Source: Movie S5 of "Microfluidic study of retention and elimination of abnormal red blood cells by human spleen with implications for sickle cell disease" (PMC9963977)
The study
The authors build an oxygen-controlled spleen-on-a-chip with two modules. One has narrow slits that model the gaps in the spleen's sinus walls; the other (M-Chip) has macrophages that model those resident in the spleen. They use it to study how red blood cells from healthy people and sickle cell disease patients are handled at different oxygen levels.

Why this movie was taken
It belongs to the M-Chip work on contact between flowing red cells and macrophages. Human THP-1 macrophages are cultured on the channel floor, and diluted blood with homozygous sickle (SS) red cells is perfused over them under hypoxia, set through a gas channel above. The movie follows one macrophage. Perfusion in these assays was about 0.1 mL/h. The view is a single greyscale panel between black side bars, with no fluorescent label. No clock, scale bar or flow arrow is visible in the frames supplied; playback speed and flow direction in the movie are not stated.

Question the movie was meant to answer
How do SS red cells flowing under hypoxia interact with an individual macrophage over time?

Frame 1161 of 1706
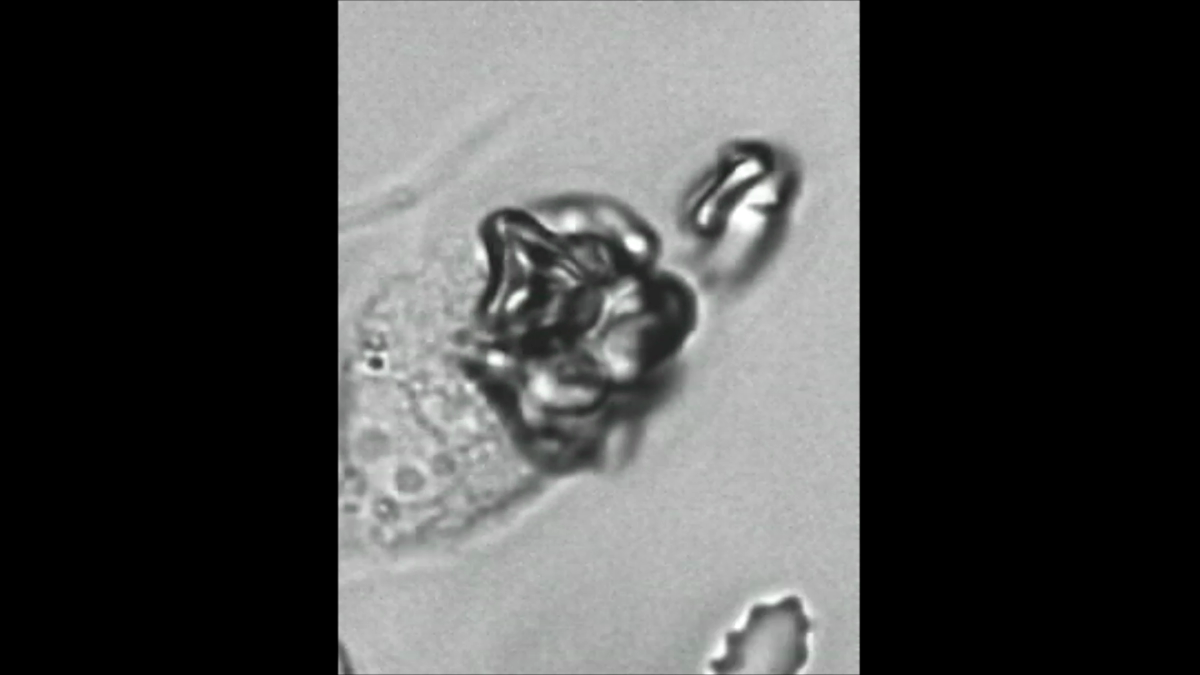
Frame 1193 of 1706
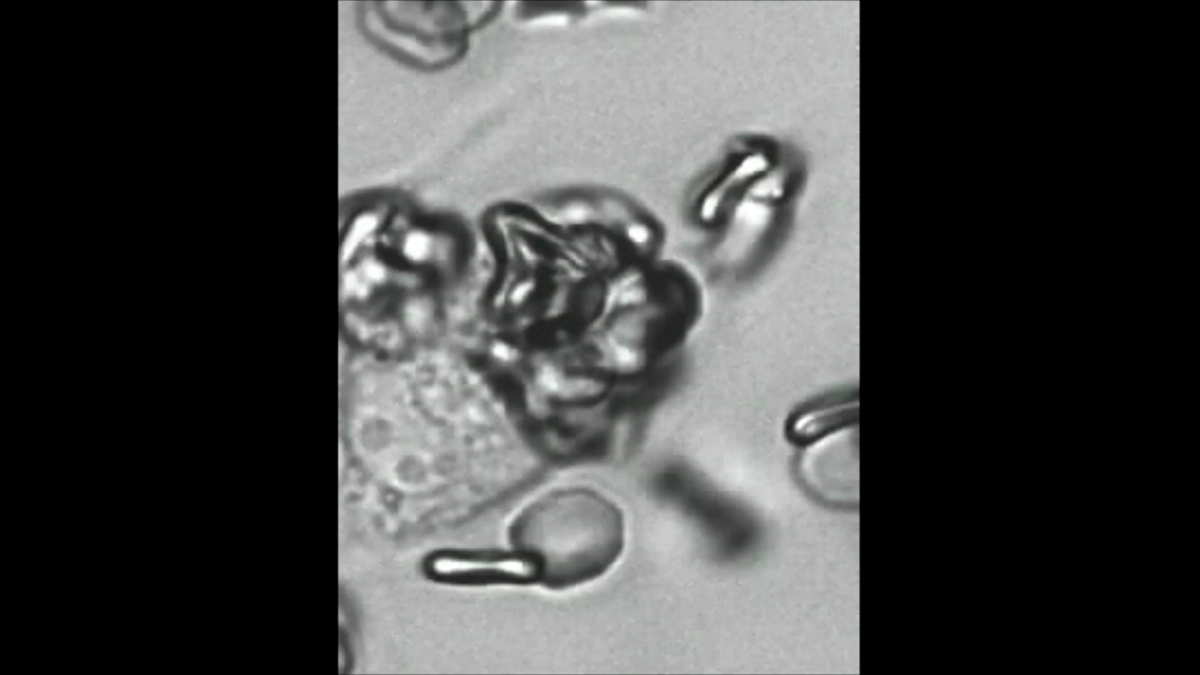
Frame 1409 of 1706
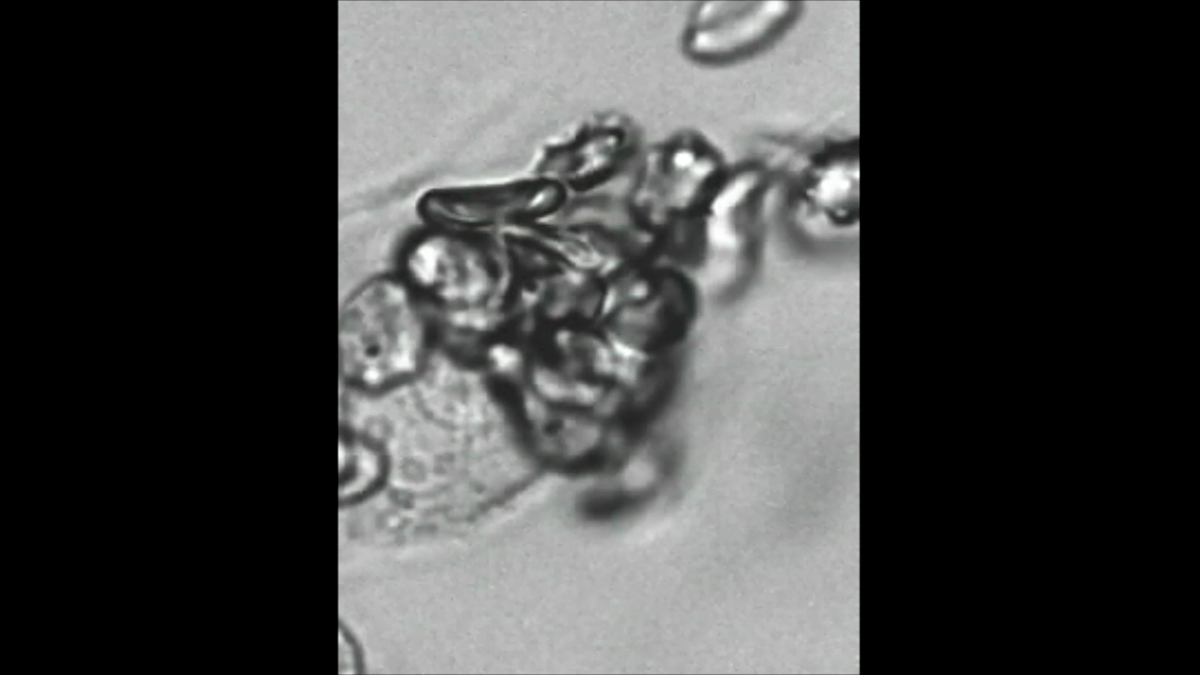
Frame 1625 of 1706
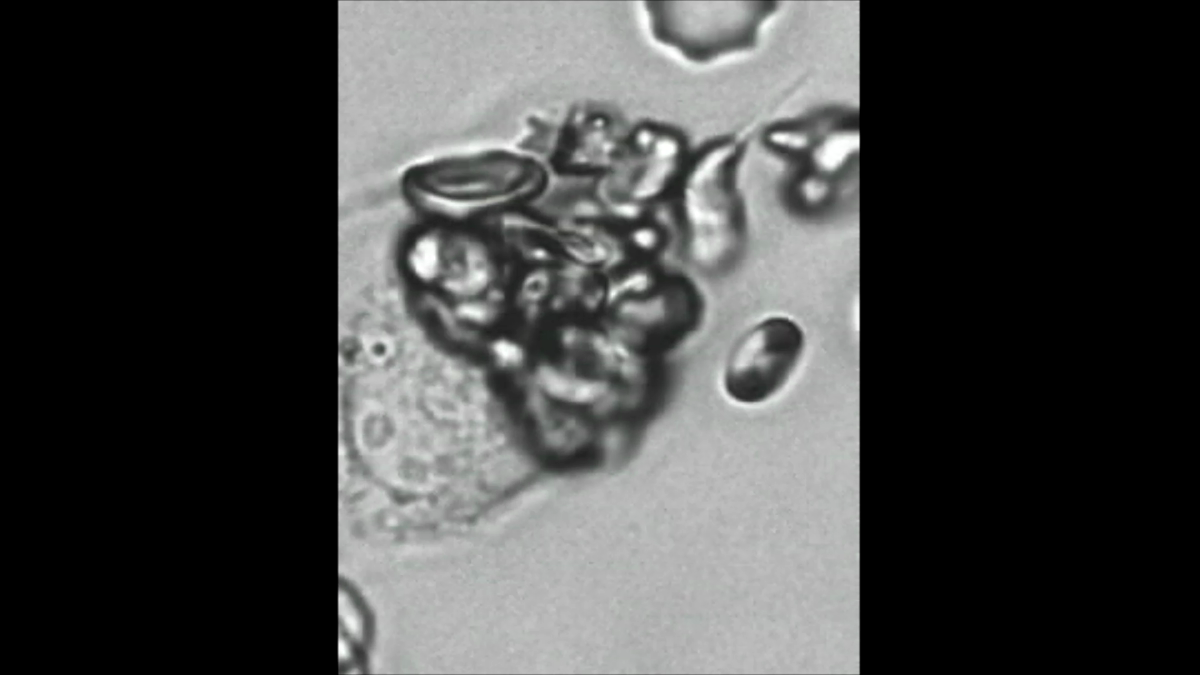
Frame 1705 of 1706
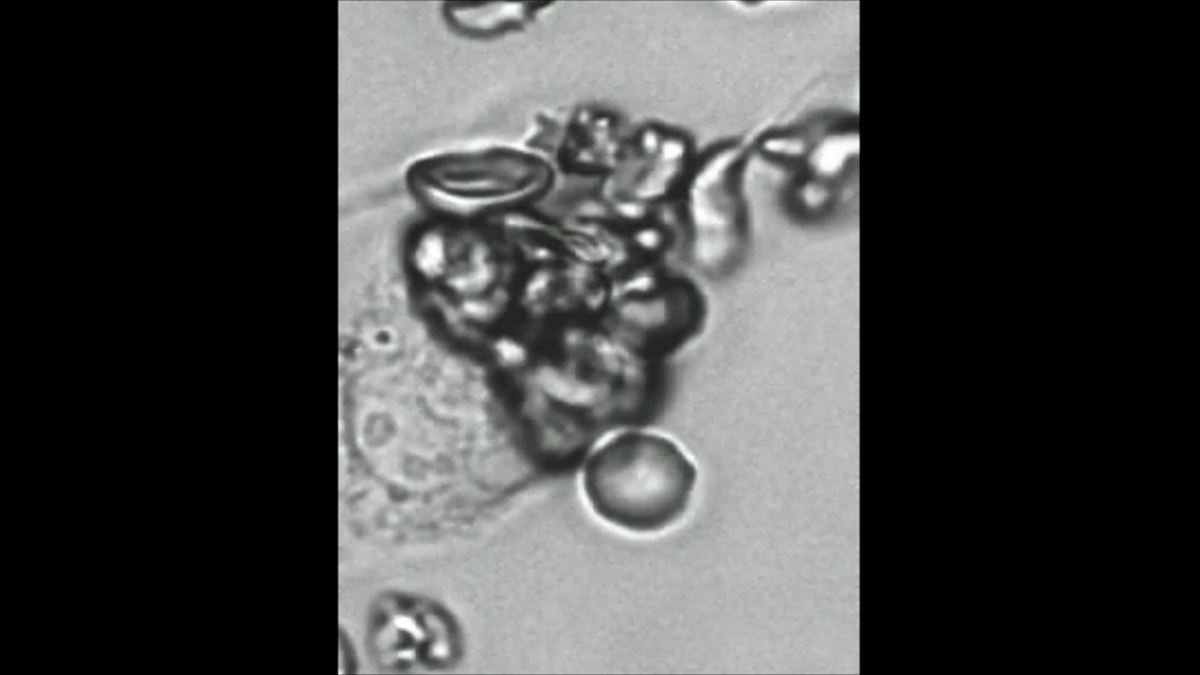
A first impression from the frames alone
Two outliers taper toward one fine strand, as if a thread carries load. Seen: the pale outlier becomes comma-shaped with a drawn-out tip running into a fine strand, and the outer neighbour points back toward the same place. The strand continues past the neighbour and persists to the end. A fainter strand lay between outlier and cluster near 1023-1057. Established: loaded red cells can pull membrane tethers, and macrophages leave retraction fibres. Inference: either a red-cell tether links the two cells, or both perch on one macrophage fibre running beneath the cluster. A fibre would extend the catching area; a tether would be a red cell-to-red cell bond able to bear force.

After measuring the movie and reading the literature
Fine streamer trails from a captured sickle cell
In one movie, one red cell held downstream of a macrophage has a drawn-out tip and a hair-thin strand that points roughly along the flow and shifts along with that cell, but nothing shows that it is a rope holding the next cell.

First, what could not be tested: whether the strand bears load, and what it is made of. There is no membrane label, no z-stack and no flow step, and this is one strand on one cell in one movie.

Late in Movie S5 a few red cells hang downstream of the clump on the macrophage. The first reader saw two of them taper toward one fine strand and suggested a thread under load.

The strand is real. At 1606-1705 its contrast is about four times that of empty background. It is secure from about frame 1450. It is visible more faintly in medians from about 1316, but single-frame values there overlap those before any strand, so its link to the neighbour's arrival at 1297-1300 is weak. The pale cell does turn from oval to comma on that arrival, which could be rotation. The strand lies at mostly 36-42 degrees, against a median of 34 degrees for passing cells and about 35 for the printed arrow.

The useful new fact is what it moves with. Between 1528 and 1588, as a spiky cell rolls over the chain and leaves, the strand shifts about 50 pixels while the macrophage stays put. Its position follows the comma cell over 23 windows (r=0.995; early 0.78, late 0.98), better than the neighbour's tip (0.71). This excludes a scratch, fringe or fibre fixed to the floor. Against simple attachment, one step dominates the correlation, the slope is 1.29 overall and 1.67 late rather than 1, and some late motion is shared drift. It may swing, or be a loose fibre caught on the cell.

The load-bearing link is not shown. The strand runs past the neighbour and fades inside the field; late single-frame shifts of the two cells are uncorrelated; the comma nearly keeps its shape. The neighbour is cut by the field edge and could be held elsewhere. The earlier strand is only a blur with a dot.

Fig. 3B's last panel prints the tip and the start of the line without comment. The paper describes sickle spicules and red-cell-to-red-cell adherence, and S6 shows loosely similar extensions. Flow-drawn red-cell tethers are established and proposed for the spleen (the nearest paper opened). The companion model uses short-range attraction, without tethers in the passages read.

Verdict: a genuine, unremarked thin streamer associated with one captured sickle cell, most likely a known kind of structure. Two-colour membrane labels and stepped flow would decide.

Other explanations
1. Floor scratch, fixed fringe, or a fibre fixed to the floor along its length (<5%): against, the strand shifts about 50 px while the macrophage moves about 2 px. 
2. Macrophage process or retraction fibre, free of the floor, caught on the red cells (about 17%): for, a beaded macrophage fibre of similar direction lies upper left, S10 macrophages make thin processes, and a slope other than 1 fits a loosely caught fibre; against, no continuity with the macrophage is visible. 
3. Load-bearing red-cell-to-red-cell tether holding the neighbour (about 8%): for, the taper appears as the neighbour arrives and its tip points to the same place; against, the strand runs past the neighbour, whose tip tracks it less well (r=0.71 against 0.995), and late single-frame x-shifts of the two cells are uncorrelated (rho 0.14, p 0.43, n=34; the neighbour tracking is noisy). 
4. Fibrin, VWF or debris thread snagged on the cell (about 10%): not testable without label.

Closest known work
Nearest opened: PMC8228733 (passages): reviews Hochmuth's adhered red cells forming tethers in shear flow and proposes this for the spleen. Same kind of structure; different, single cells on glass rather than a sickle cell at a macrophage cluster. Left as new: only this one unlabelled example in that setting. 
PMC9963977 (source, passages and Fig. 3 opened): same movie; reports spicule attachment and red-cell-to-red-cell adherence, not this strand. 
PMC10752522 (passages opened): same system; red-cell aggregation as a Morse potential, cluster and transitive filtration; no strand in the passages read. 
PMC4928115 (abstract only): load-bearing neutrophil tethers proved by a forward microjump on breakage, the test missing here. 
PMC10032539 (abstract only): membrane nanotubules hold trypanosomes under flow.

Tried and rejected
Duplicate frames, focus change and drift as causes: no duplicates; macrophage sharpness broadly steady after 1447, position within about 2 px; small late drift remains. Early flow tracking was unusable because of large steps. Prior absence: tested only at 1168-1290, since before the stage shift most of the site lay at or beyond the field edge; the fixed test points match the post-1588 site better than the first one, where absence rests on the median images and a check. Taper scaling with drag: width scan gave no clear trend and flow was not stepped. The single-frame detector sometimes locked on the neighbour's edge, so window medians were used. Second attachment point: not determinable.

